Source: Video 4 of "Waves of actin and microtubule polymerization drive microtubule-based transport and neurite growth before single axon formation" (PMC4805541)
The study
The authors film cultured hippocampal neurons from embryonic day 18 rats at the stage when a neuron has several short processes (neurites), each able to become an axon or a dendrite. They ask how actin, microtubules and microtubule-based transport relate to one another and to neurite growth.

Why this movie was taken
It is part of the basic description of where a microtubule motor is found in these neurons over hours; no drug is described for it. The neuron expresses F-tractin-mCherry (white), a marker for filamentous actin, and CA-KIF5C-Venus (green), a constitutively active Kinesin-1 motor domain (amino acids 1–560) used to follow Kinesin-1 along microtubules. Single panel, 19 frames, one every 15 min. The printed clock runs from 0 hr to 4 hr, apparently in whole hours (18 intervals would make 4.5 h). Scale bar 30 µm.

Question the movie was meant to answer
Where in the neuron is the Kinesin-1 motor domain over time, and does its distribution among the cell body and neurites change or stay the same?

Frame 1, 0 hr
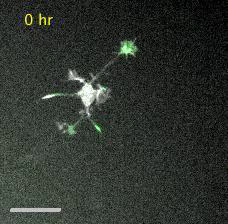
This is a young hippocampal neuron that has not yet visibly committed to an axon: its cell body carries several short neurites, the longest only about 25 µm before its growth cone. Actin filaments, reported by F-tractin, build and reshape the growth cones, while microtubules in the shafts serve as tracks. Kinesin-1 walks toward microtubule plus ends; in rat hippocampal neurons at this stage most neurites mix orientations, with outward plus ends in the majority, and a few are almost uniformly plus-end-out (PMC12718633). CA-KIF5C lacks the tail that carries cargo and normally switches the motor off, so it should keep walking and pile up where tracks end. Its accumulation therefore reports the balance of motor delivery and retention in each neurite, not cargo delivery.

At the start, the motor is distributed unequally but is not confined to one process. It fills the spiky growth cone of the longest neurite and also marks the ends of both branches below the cell body. In the process on the far side of the cell body from the broad one, it lies along the distal shaft behind an actin-rich tip. The short, fan-tipped neurite has abundant F-actin but little detectable motor, so an actin-rich tip alone does not ensure accumulation. The short, broad process beside the cell body holds only a small patch.

The longest neurite may be a future axon, but one frame cannot show this. The test is whether these pools persist or shift between neurites; at 15-minute intervals, individual motor runs will be missed.

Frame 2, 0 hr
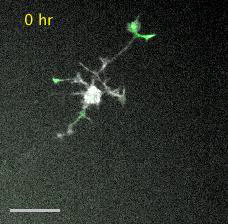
The neuron keeps its motor pool in the longest neurite while the smaller pools are redistributed, all within 15 minutes. That neurite's shaft has lengthened by roughly 10 µm, and its single growth cone has become two terminals, one rounded and one pointed, both full of CA-KIF5C. Microtubules have probably entered both, giving the motor two track ends.

The fan-tipped neurite, which had almost no motor, has sent out a thin extension with CA-KIF5C at its tip. The neighbouring process has thinned to a faint, actin-poor strand and lost its motor. Below the cell body, one branch has shrunk to a spur and the other has actin-rich tips with little motor; CA-KIF5C now lies near their fork, perhaps because distal microtubules withdrew. The broad process has extended with F-actin but hardly any motor, so outgrowth does not require visible accumulation.

Gain and loss in different neurites fit competition for a shared motor supply, but local track changes could do the same. All of it falls between two consecutive images, so the order of gains and losses cannot be told.

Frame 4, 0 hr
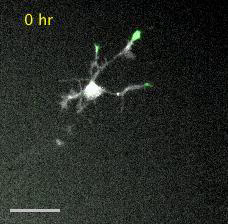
The neuron keeps supplying CA-KIF5C to its longest neurite while the smaller pools change places over about 30 minutes. The two terminals of that neurite first become one broad, motor-filled end. The neurite then shortens by roughly 10 µm into a compact bulb, leaving an actin-rich side patch behind it. The motor therefore stays through a retraction, so accumulation does not ensure steady growth.

The broad process now gains motor: a pool appears at its tip as it extends, and it ends about 15 µm longer. F-actin-rich outgrowth there preceded visible motor arrival, so perhaps microtubules advanced into the new actin-rich region. Across the cell body from it, another process spreads as an actin-rich sheet with no visible motor. The fan-tipped neurite's extension loses its motor pool, while a short process next to the longest neurite goes from actin-rich and motor-poor to motor-tipped; these two share so small a space that the motor may have moved between them.

Below the cell body, the process loses its motor before its shaft fades, leaving distal actin remnants. Loss of tracks could explain this, though microtubules are not labelled.

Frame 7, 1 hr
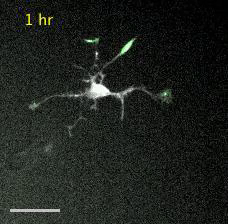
The neuron now holds CA-KIF5C at four neurite ends at once, while the neurite with the brightest pool keeps shortening. Over about 45 minutes that neurite draws its bulb in by several µm and stretches it into a spindle, so its lead in length disappears, but its motor stays. Its actin-rich side patch briefly becomes a branch, then is lost without visibly gaining motor.

The other two established motor-tipped processes behave differently. The short one beside it gains only a few µm and widens into a sideways end with overlapping motor and F-actin. The broad process advances roughly 10 µm, with a pause, and its compact pool spreads through a large growth cone, perhaps as microtubule ends splay apart. Its side branch lengthens with F-actin but no visible motor.

Across the cell body, an actin-rich process more than doubles in length, and a faint motor signal is clear at its tip only by the end. Again, outgrowth precedes detectable motor, probably because microtubules follow actin-led advance. A gain there without loss of the brightest pool argues against strict winner-take-all competition.

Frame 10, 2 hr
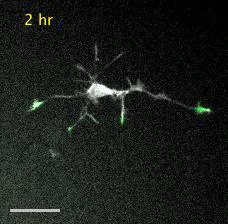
The neuron empties CA-KIF5C from its former front-runner and ends with the motor in a different set of neurites. The bright spindle slides toward the cell body by roughly 10 µm per 15 minutes, spreads at the neurite base and vanishes, leaving a thin actin process beyond it. Microtubule ends probably withdrew inside the actin shell; steady backward flow of the microtubule network, which accompanies Kinesin-1 exit in other young neurons, runs at only about 0.04 to 0.3 µm/min (PMC9635826), so it would be too slow alone. As the spindle reaches the base, the neighbouring process's pool brightens and also shifts about 10 µm inward, then is gone 15 minutes later.

As these pools disappear, the motor brightens in the broad process and in the long process across the cell body. The broad process's side branch and the process below the cell body first thicken with F-actin and no visible motor; 15 minutes later that F-actin has thinned and motor sits at the side branch's tip and, weakly, at a branch tip below. A pulse of F-actin may open these shafts to microtubules and motor. The timing also favours redistribution of a shared supply.

The broad process advances more than 20 µm as its pool brightens, whereas the process across the cell body gains motor with little net growth, so the two remain loosely coupled. Early dominance in length and motor therefore did not predict a lasting lead.

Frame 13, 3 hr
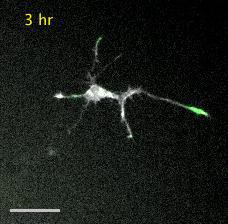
The neuron now concentrates CA-KIF5C mainly in the broad process, now its longest neurite, as the other established pools drain over about 45 minutes. That growth cone spreads and advances by at least 10 µm, then draws back by a similar distance into a compact, motor-filled spindle. Its stronger signal could reflect compaction as well as added motor, and its retreat again separates retention from growth.

In the process across the cell body, motor and neurite retract together: the pool moves about 10 µm inward in the first 15 minutes and reaches the neurite base in the next, while the neurite itself loses more than 20 µm. Only then does the motor fade to a strand behind a slightly re-extended, actin-rich tip. This differs from the former front-runner, where motor slid inward inside a longer-lasting actin process; here the whole neurite, probably with its microtubules, is withdrawn. In the side branch, the motor first falls behind the tip and then disappears, yet the branch ends about 10 µm longer, thick and actin-rich. The process below the cell body also loses its motor, then thins.

The thin process that neighbours the former front-runner, emptied earlier, lengthens by several µm and then regains a weak motor signal at its tip. A neurite that has lost its pool can therefore recapture motor.

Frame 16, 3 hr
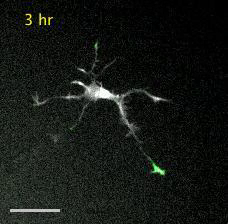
The neuron switches its main CA-KIF5C pool from the broad process to that process's own side branch. The broad process first shortens by roughly 10 µm with its motor still in a spindle. Within the next 15 minutes it loses the motor and shortens by about 20 µm more, leaving actin-rich remnants. Meanwhile the side branch extends about 8 µm behind an actin growth cone with almost no motor, then fills with motor and advances nearly 20 µm more. Growth continues more slowly while the motor stays, again placing actin-led advance before visible motor arrival.

Both branches share a trunk, so microtubules probably withdrew from one and invaded the other, redirecting the motor at the fork. Released motor may also have fed the process across the cell body. It lengthens by about 12 µm without motor while a large actin-rich swelling spreads at its base; 15 minutes later the swelling is gone and a bright motor pool fills its distal shaft, to be lost within another 15 minutes. An actin pulse thus again comes just before motor entry, though not before lasting retention. The thin process next to the former front-runner loses and regains a weak tip signal, and another thin process below gains one. The dominant pool has moved, but the neuron has not settled on a lasting winner.

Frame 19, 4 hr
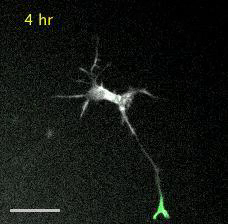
The neuron now holds all its detectable CA-KIF5C in one neurite, the former side branch, which grows about 25 µm in 45 minutes. It advances roughly 10 µm in each of the first two 15-minute intervals, then about 5 µm as its end forks. The motor stretches from a compact pool into a long spindle, then fills both arms of the fork. Microtubules probably advance in a bundle and then splay into both arms; motor now reaches close to the leading edge, without the long actin-led gap seen earlier.

The weak pools at the two thin processes vanish within the first 15 minutes. The lower one shortens sharply and the process across the cell body also retracts, while the former broad process stays motor-free and shortens. A new process beside the cell body pushes out an actin-rich tip without a clear motor pool, then thins and shortens, so F-actin alone does not sustain it here. Loss elsewhere fits competition, but the winner's signal rises by far more than the two weak pools held, so most of its added motor probably came from a less visible reserve, perhaps the cell body.

At over twice the length of any other neurite, this one resembles an emerging axon, but earlier leads reversed and the movie ends too soon to show commitment.

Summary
This neuron builds actin-rich growth cones on several neurites. Microtubules, not labelled here, serve as tracks on which CA-KIF5C walks outward and accumulates at neurite ends. At the start the motor fills the longest neurite's growth cone, with smaller pools elsewhere. During clock hour 0 the small pools change neurites; by clock hour 1 four ends hold motor at once. Around 2 hr the first leader retracts and empties, while the broad process, its side branch and the process across the cell body become motor-tipped. Around 3 hr the broad process dominates, then loses its pool to its side branch. In the final frames, labelled 4 hr, this branch holds all the detectable motor and grows to over twice the length of any other neurite. Actin-led extension, and several times an actin-rich swelling of the shaft, preceded visible motor; some motor-filled ends retracted, so motor and growth are linked only loosely. Competition for shared motor and local changes in tracks could both contribute.

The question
The motor domain concentrates at or near neurite ends, and its distribution changes repeatedly. The 0 hr frames show unequal pools in several neurites; the later 2 hr frames show pools in the broad process, the process across the cell body, the side branch and a lower branch; the 3 hr frames show one dominant pool, with weaker or brief ones; the 4 hr frames show one pool only. The cell body cannot be judged here, because its bright F-tractin signal masks motor in the merged image. In another neuron of this study, shown with the motor separately, the cell body stays clearly labelled while neurite pools come and go, so a reserve there is likely. For this neuron the movie answers clearly that distribution shifts among neurites, as active Kinesin-1 also does in other unpolarised hippocampal neurons (PMC9635826, PMC4893161). It answers only partly how: 15-minute sampling cannot follow individual transfers. Whether the last pool marks an axon remains open.

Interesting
1. Motor pools move toward the cell body before disappearing (around 2 hr and between 2 and 3 hr). In the first leader the motor slides inside a lasting actin process; in the process across the cell body the neurite retracts with it. The pools move at 0.5 to 0.9 µm/min, faster than the 0.04 to 0.3 µm/min reported for microtubule network movement in such neurites (PMC9635826), so shrinking microtubules or neurite retraction may add to it. The slide is clear; the cause is a guess. Test: image photoactivated tubulin, EB3 and motor together, and compare anchoring microtubules with stabilising their ends.

2. The dominant pool switches between two branches sharing a trunk (clock hour 3). Tracks may be reallocated at the fork, with motor released from one branch feeding the other. Confidence in the switch is high, in direct transfer low. Test: photoconvert motor in one branch and follow it, with microtubules labelled.

3. Actin-rich swellings come one frame before motor in the side branch and lower process (around 2 hr) and the process across the cell body (clock hour 3). They could be travelling actin waves, which move at about 2 to 3 µm/min in hippocampal neurons (PMC5741660), and which may open the shaft to microtubules and motor. In another neuron of this study filmed every 5 min, motor in a shaft rises together with, or about 5 min after, each actin swelling. Confidence is moderate for the order and low for the cause, because 15-minute sampling cannot show travel and some swellings brought no motor. Test: film F-actin, microtubules and motor every minute, then inhibit actin assembly locally.

